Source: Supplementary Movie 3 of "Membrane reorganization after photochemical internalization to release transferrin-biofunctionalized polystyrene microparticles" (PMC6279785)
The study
The authors test photochemical internalization in cultured SKBR3 human breast cancer cells, which overexpress transferrin receptors. A photosensitizer taken up by the cells is excited with red light, and the authors ask what this does to endolysosomal membranes and their cargo.

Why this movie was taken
It belongs to the set-up experiments, done with soluble transferrin and no microparticles. Cells were incubated for 20 h with 20 µg/ml transferrin-Alexa Fluor 488 and the photosensitizer AlPc at 2 µg/ml, washed, kept 4 h in fresh medium, then irradiated for 30 s with red light (620–630 nm). Companion movies show no AlPc and 1 µg/ml AlPc. Single wide-field fluorescence view, shown in greyscale; the only signal is the Alexa 488 (green) channel, reporting labelled transferrin. The paper reads discrete dots as transferrin inside endosomes or lysosomes. Still images in the paper were compared at 0 and 7 min after irradiation; the movie's exact start, end and frame interval are not stated. No clock or scale bar is visible in the first and last frames.

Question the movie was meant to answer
Does the distribution of labelled transferrin in the cells change over the minutes after irradiation, and if so, how?

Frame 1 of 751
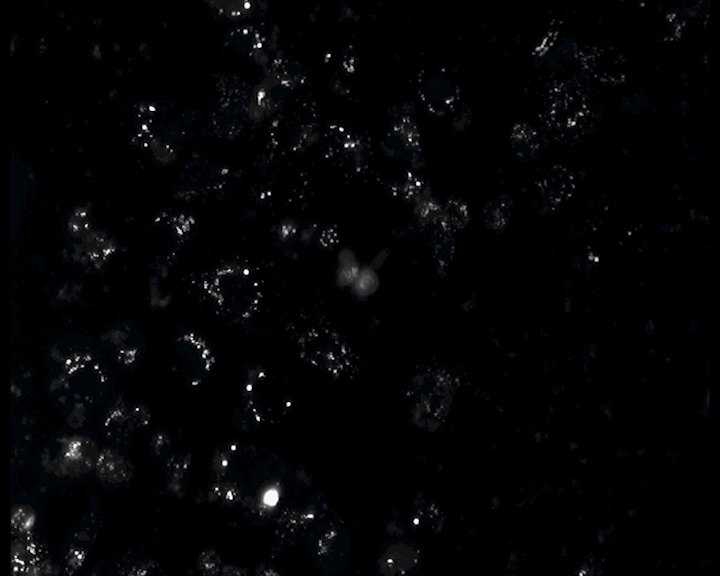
These SKBR3 cells hold their labelled transferrin inside membrane-bound compartments: most of the visible signal is discrete dots, with little in the surrounding cytoplasm, although the display's black level could hide a weak haze. In several cells the dots form arcs or rings around a dark centre, probably the nucleus, which fits the perinuclear clustering of late endosomes and lysosomes. Dot number and brightness differ between cells, so uptake or retention is uneven. A few rounded cells already show a diffuse haze, which could be out-of-focus signal or earlier damage.

In other work, transferrin binds its receptor, enters through clathrin-coated pits, gives up iron in mildly acidic early endosomes and mostly recycles to the surface within tens of minutes. After a 4 h chase, the remaining label is therefore probably the fraction diverted to late endosomes and lysosomes. Alexa 488 is largely insensitive to pH, so acidity should not hide it there.

AlPc is expected to sit in these same membranes. Excited by red light, it makes singlet oxygen, which reacts within a very short distance and oxidises nearby lipids and proteins. The experiment tests whether this makes the membranes leaky. Escaping transferrin should turn dots into a diffuse signal through the cytosol; intact compartments should keep their dots.

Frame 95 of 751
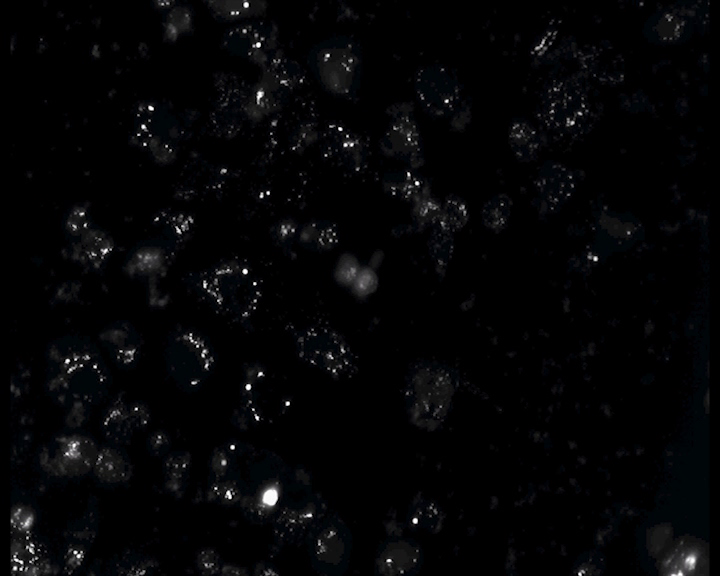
Release of transferrin has probably begun, but in only a few cells. In one cell near the top of the field, a diffuse signal fills the cell body within the last sixth or so of this interval, around dots that were already there. That fits transferrin escaping from some compartments into the cytosol while others hold. A cell right of centre in the lower half grows hazier as its dots lose contrast, and a ringed cell in the upper part loses several dots while its interior lifts slightly. Most neighbours keep their arcs and rings almost unchanged.

This staggered onset suggests that each cell crosses its own damage threshold, perhaps set by how much AlPc its endolysosomes carry. The abrupt filling argues against gradual dye leakage, though focus could contribute to the dimmer dots.

Not every new haze is release: several blurred bodies drift in from the edges or come into focus between attached cells, probably loose cells floating or settling.

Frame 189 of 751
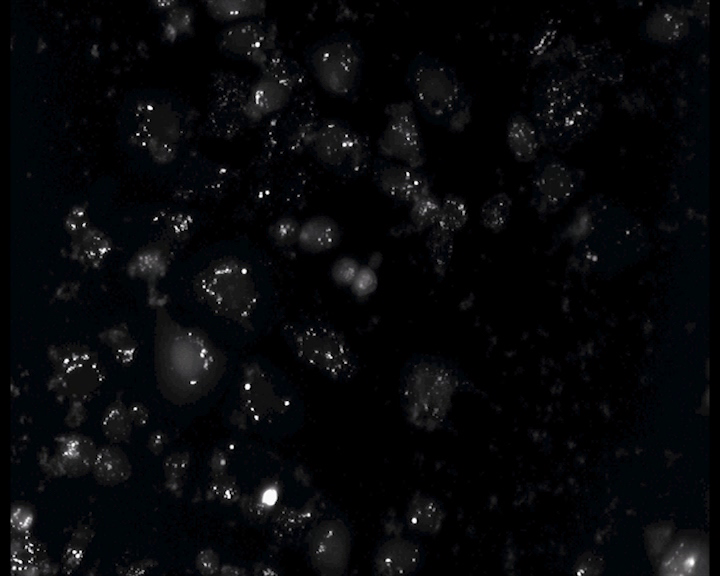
Transferrin release is now spreading through the population, with many cells gaining a diffuse signal while keeping part of their dots. The clearest is the arc-bearing cell in the lower left. Its dark centre lifts faintly soon after the interval begins, but about half of its filling comes within some 15 frames around frame 170, reaching a tapered extension as the upper part of its arc vanishes. That pairing fits several neighbouring endolysosomes rupturing almost together and emptying into the cytosol.

Other cells show the same on a smaller scale. A ringed cell in the upper part loses most of its brightest cluster near frame 109, and its interior brightens in the same step. The ringed cell above the arc-bearing cell loses a bright dot near frame 133, and the cell with sparse large dots loses one near frame 155; each gains a weak haze at once. A small round cell near mid-field loses its dots in turn and fills most toward the end. These sudden losses favour rupture over slow leakage. The finely dotted cell at upper right barely changes.

The diffuse signal is brightest over the presumed nucleus. Wide-field imaging sums the thickest part of the cell, so this may not be nuclear entry. Intact transferrin (about 80 kDa) should cross nuclear pores poorly, but dye-carrying fragments made in lysosomes could pass.

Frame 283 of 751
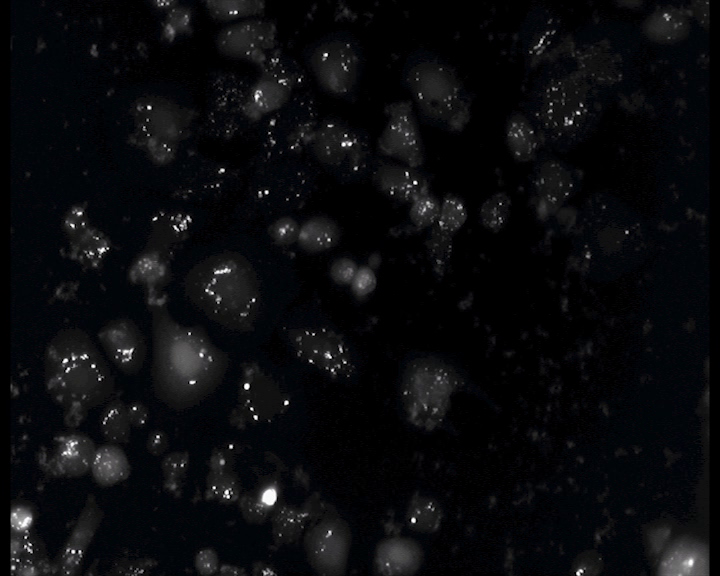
Transferrin release now reaches cells that had been holding their label, and single endolysosomes can be seen to fail. The ringed cell above the arc-bearing cell loses its brightest dot near frame 194 and its haze steps up at once, then creeps upward while most of its other dots persist; the left-hand ringed cell fills slowly to its full outline. A rounded cell at the lower edge loses dots one after another, and its haze climbs by more than half around the losses near frame 270, which fits their contents entering its cytosol. A small round cell at lower left brightens steeply from mid-interval, and a spindle-shaped cell near the bottom lights up along its length. Even the finely dotted upper-right cell gains a faint haze, so its endolysosomes were slower to leak rather than resistant.

The arc-bearing cell loses more dots while its centre brightens by about a third and sharpens into a disc. Its periphery gains little beyond the general background rise, so released label may be moving slowly from cytosol into the nucleus. Elsewhere haze grows with little dot loss; released dye may brighten by escaping self-quenching, or each compartment may leak only part of its load.

The haze stops at cell outlines, suggesting that plasma membranes still retain the label. A few cells, including the one with sparse large dots, remain mostly punctate.

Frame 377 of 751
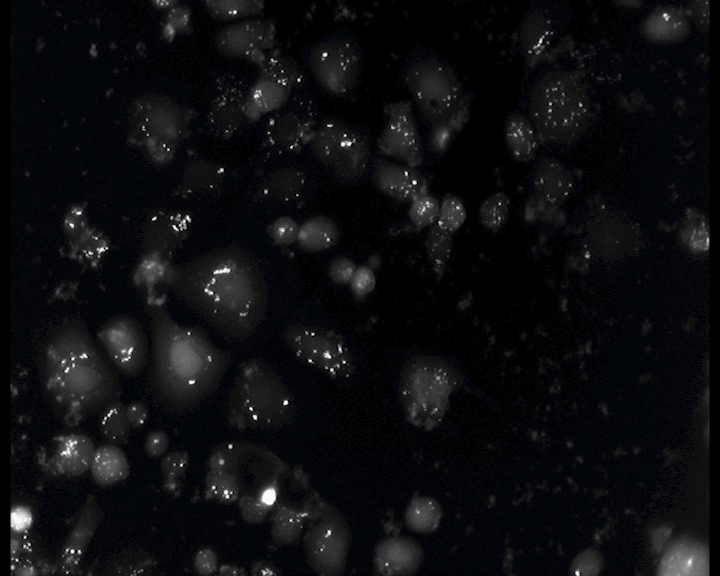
Individual endolysosomes continue to fail outright, and the cells that were still punctate are giving way. In the cell with sparse large dots, the largest dot disappears late in the interval and haze rises through the cell body in the same few frames, while its other big dots stay. Losing one heavily loaded endolysosome is probably enough to stain much of the cytosol. A rounded cell near the lower edge loses its one large dot near frame 366, and its haze rises by half within two frames, so the load spreads through this small cell almost as soon as its membrane opens. A small round cell at lower left also loses a dot as it brightens, near mid-interval, and several finely dotted cells higher up turn hazier.

In the left-hand ringed cell, the haze brightens most in a defined disc inside the ring, as in the arc-bearing cell. That edge makes nuclear entry more likely than thickness alone, perhaps by lysosomal fragments, though a nuclear marker would be needed.

The arc-bearing cell has nearly plateaued, probably because its releasable label is running low. The elongated dotted cell near mid-field has gained only a faint haze and keeps nearly all its dots.

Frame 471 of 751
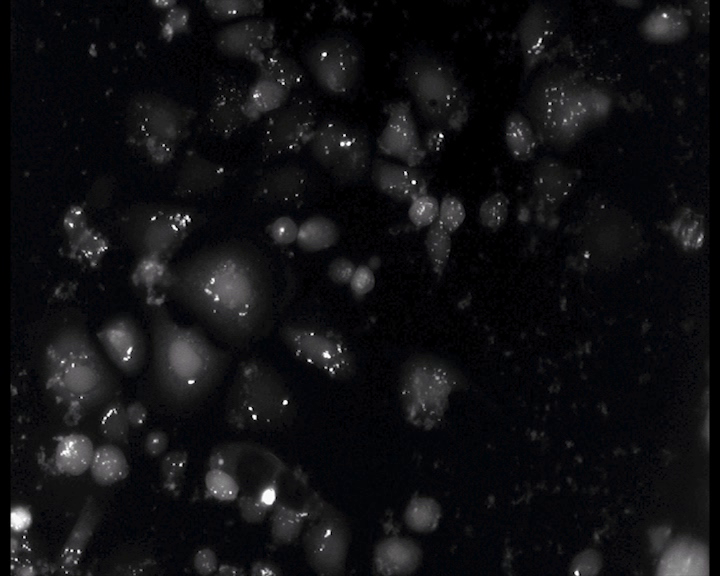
Release continues one cell at a time, and the cells differ in pace. The ringed cell above the arc-bearing cell loses a thick run of clustered dots in two steps early in this interval, near frames 389 and 411. Its haze builds through these losses, jumps at the second and spreads toward the full outline, which fits neighbouring endolysosomes rupturing and emptying into a shared cytosol. A small cell by the very bright spot near the bottom also fills in two steps, one early and one just past mid-interval, each with lost dots. A rounded cell at lower left that was already hazy brightens again near the end. The elongated dotted cell near mid-field gains clear haze between persistent dots, after only a faint one before.

The newly leaking ringed cell also develops a brighter central disc, which strengthens the case for label entering nuclei. The arc-bearing cell loses another dot without brightening, so it stays at its plateau.

At upper right, a blurred cell drifts against the finely dotted one, so the extra haze there cannot be read as release.

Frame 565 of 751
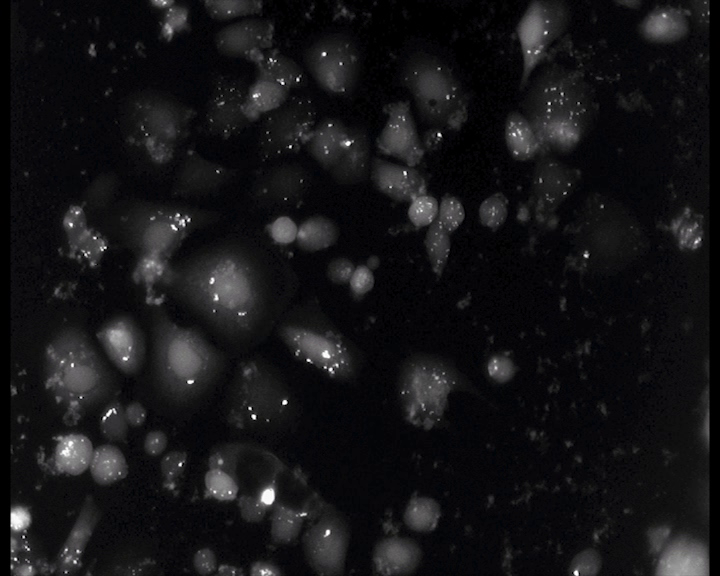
Endolysosomes are now emptying even in cells that leaked little before, and single losses can be matched to filling of the cytosol. The small round mid-field cell loses its one dominant dot just past mid-interval and at once becomes evenly bright, which fits one heavily loaded compartment rupturing and its cargo diffusing through a small volume. A cell higher up loses its brightest dot slightly earlier as its haze rises, and a neighbour loses one of a close pair of dots.

The tapered cell at the upper right edge, mostly punctate until now, carries a thick cluster of dots that shortens step by step before mid-interval as its haze creeps up. Near frame 510 the brightest remaining part of the cluster vanishes, and the cell fills to its tip within about two frames while several dots remain. Losing a few heavily loaded compartments therefore probably accounts for most of its filling. The elongated dotted cell fills more gradually, its centre brightest.

The arc-bearing cell stays at its plateau, suggesting that the plasma membrane still holds released label. The new round cell right of centre sharpens out of a blur, so it is settling into focus, not releasing transferrin.

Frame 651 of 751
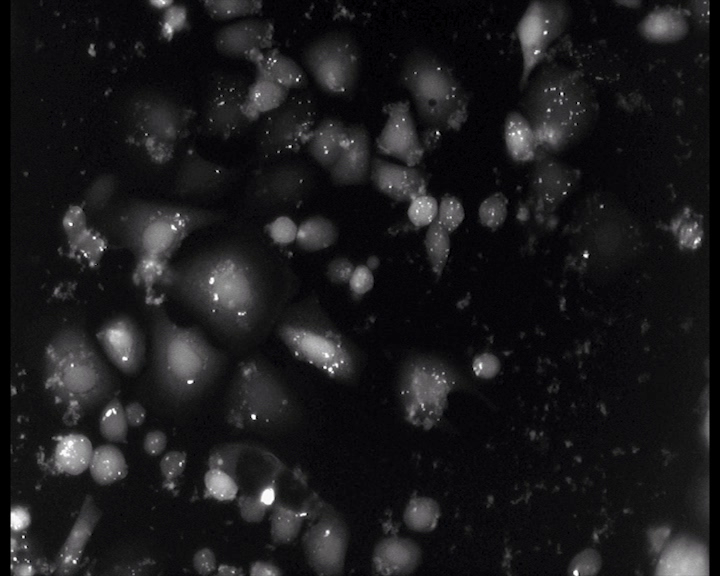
Endolysosomes keep failing singly, and their losses pair closely with cytosolic filling in several cells. The elongated dotted cell near mid-field loses much of its dominant cluster in steps through mid-interval as its elongated centre brightens, while smaller dots along its edge persist. Of two touching cells in the upper part, one dominant dot dims abruptly to a remnant just after mid-interval and the neighbouring cell body brightens by about half within two frames, so the emptied compartment probably belonged to the neighbour. The cell with sparse large dots loses another one late, its haze rising again in the same step, which fits repeated ruptures adding to one shared cytosolic pool.

A cell just above the largest hazy cell, with its dots in one cluster beside a central disc, loses part of that cluster as the disc brightens steadily, again suggesting nuclear entry. A small pointed cell at lower left starts filling before mid-interval and keeps its brightest dots, and an oval cell at upper right brightens steadily throughout, so new release continues this late.

The large, already hazy cells brighten little beyond the rise seen across the whole field, so they still retain released label. The recently settled round cell shifts and turns, so its changing dots are not evidence of release.

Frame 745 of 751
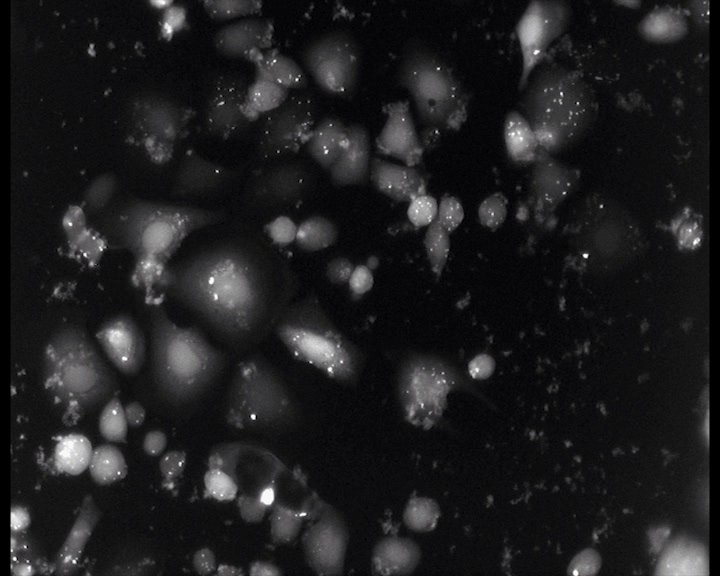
Endolysosomes are still rupturing near the movie's end, though mostly one at a time in cells that have already leaked. The clearest case is the small pointed cell at lower left: it loses one of its two bright dots just past mid-interval, and its cell body brightens by about a fifth within a few frames, so one compartment's cargo probably spread through much of that small volume. Nearby, the largest hazy cell loses its lower pair of dots in stages, and the arc-bearing cell, with its bright central disc, loses its last prominent dot late. Neither brightens much, as expected if each load is diluted into a larger pool.

The bright round cell at lower left gains haze and looks more uniform. Several compartments may be emptying, but its signal is nearing the display's ceiling, which alone would flatten its dots.

Transferrin has thus shifted from dots toward diffuse signal in many cells, but not completely: about a quarter of the bright dots seen at the start keep at least half their contrast, so damage varies even within one cell. Haze remains inside cell outlines, with no sign of bulk loss. In the companion movie without AlPc, irradiated cells stay punctate, which supports excited AlPc as the cause.

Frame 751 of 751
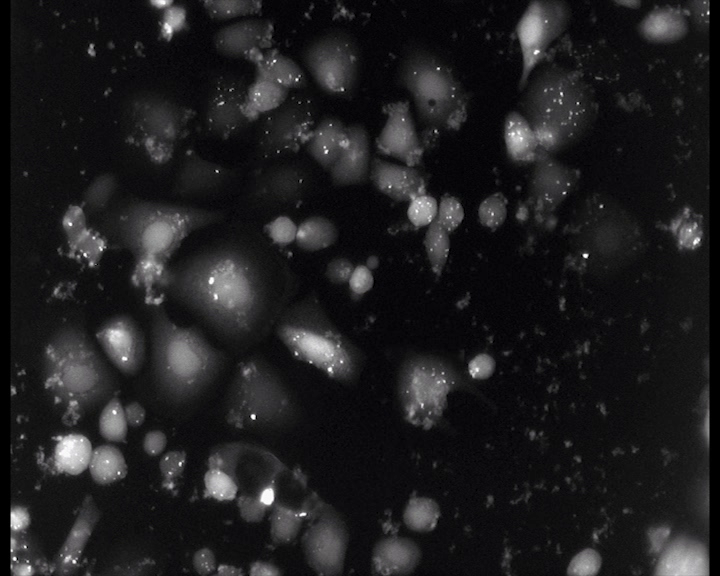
One more endolysosome ruptures in the last frames, although transferrin is otherwise almost static. The oval cell cut by the lower edge toward the right loses its one very bright dot between frames 749 and 751, and its visible cell body brightens by about a fifth in the same step. Its outline and a fainter second dot stay in place, so the dot did not simply move out of view; its cargo probably spread through the cytosol. The largest hazy cell, the pointed cell at lower left and the cell with sparse large dots all keep their remaining dots and haze. Release has therefore not stopped when the movie ends.

The movie ends with two pools of label, one diffuse within cell outlines and one still in dots. The surviving dots are probably endolysosomes that carried less AlPc or took less oxidative damage. The haze still stops at cell outlines, so plasma membranes probably still retain much of the released label, though this does not show that the cells will survive.

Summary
SKBR3 cells take up labelled transferrin by receptor-mediated endocytosis. After the 4 h chase, the remaining label probably sits in late endosomes and lysosomes, alongside AlPc, which makes short-lived singlet oxygen under red light. At frame 1 most visible label is in dots, often ringing a dark centre. By frame 95 a few cells gain diffuse signal, and by frame 189 many do, most clearly the arc-bearing cell, which gains about half of its early filling around frame 170 as part of its arc vanishes. Between frames 189 and 651 release reaches most attached cells at different paces. Some fill gradually, but many step up within a few frames as one or more dots disappear, which fits endolysosomes rupturing one by one. The arc-bearing cell nearly plateaus by about frame 377, probably because its releasable label runs low. Losses continue to the last frames, where an oval cell at the lower edge loses a bright dot and brightens at once. Haze stays within cell outlines, so plasma membranes probably still hold much of the label. The frame interval is not given, so these times cannot be converted to minutes.

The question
Yes: transferrin redistributes from discrete dots to a diffuse signal through the cell body, unevenly and incompletely. Frames 1, 189, 471 and 751 show this clearly. About a quarter of the bright dots visible at the start keep at least half their contrast near the end. The strongest evidence that endolysosomes release their cargo is dot loss paired with filling, near frames 109, 155, 194, 270, 357, 366, 411, 510, 520, 618, 629, 710 and 750. Background and debris also brighten, and the black level hides faint haze early, so slow rises and exact onsets are uncertain, but neither explains cell-by-cell steps. In the companion movie without AlPc the background rises too, yet cells stay punctate and about three quarters of the dots keep half their contrast over a longer recording; with 1 µg/ml AlPc, cells also fill. Together these support excited AlPc as the cause, though each condition is a single field, so the two doses cannot be ranked.

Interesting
First, several cells develop a bright central disc inside their ring of dots, first in the arc-bearing cell (frames 189 to 283), where the centre keeps brightening after the periphery has almost stopped. Lysosomal transferrin fragments may enter nuclei, though cell thickness contributes. Confidence is moderate. Confocal imaging with a nuclear dye, and gels to size the released label, would test this.

Second, endolysosomes keep failing to the end of the movie, although irradiation lasted only 30 s. In another photochemical internalization system, endosomes broke seconds to minutes after light, far beyond the microsecond lifetime of singlet oxygen, and dots vanished suddenly as cargo dispersed (PMC4685267). Lipid peroxidation or osmotic swelling may likewise weaken membranes progressively here, or the imaging light may add damage through AlPc or the dye. The late losses are clear; the cause is a guess. Varying imaging dose, adding antioxidants or osmotic protectants, and tracking galectin-3 recruitment alongside AlPc content per compartment could separate these.

Third, released label leaves rounded dark areas. A small one in an upper ringed cell is outlined by haze from about frame 109, but is already a dark notch at frame 1 and hardly changes size, so it is probably a vacuole that predates release rather than a swollen endolysosome. A large one beside the very bright spot (clearest from about frame 400) could be a vacuole, a nucleus or a gap between cells. Confidence is low. LAMP1, membrane and nuclear markers would tell.

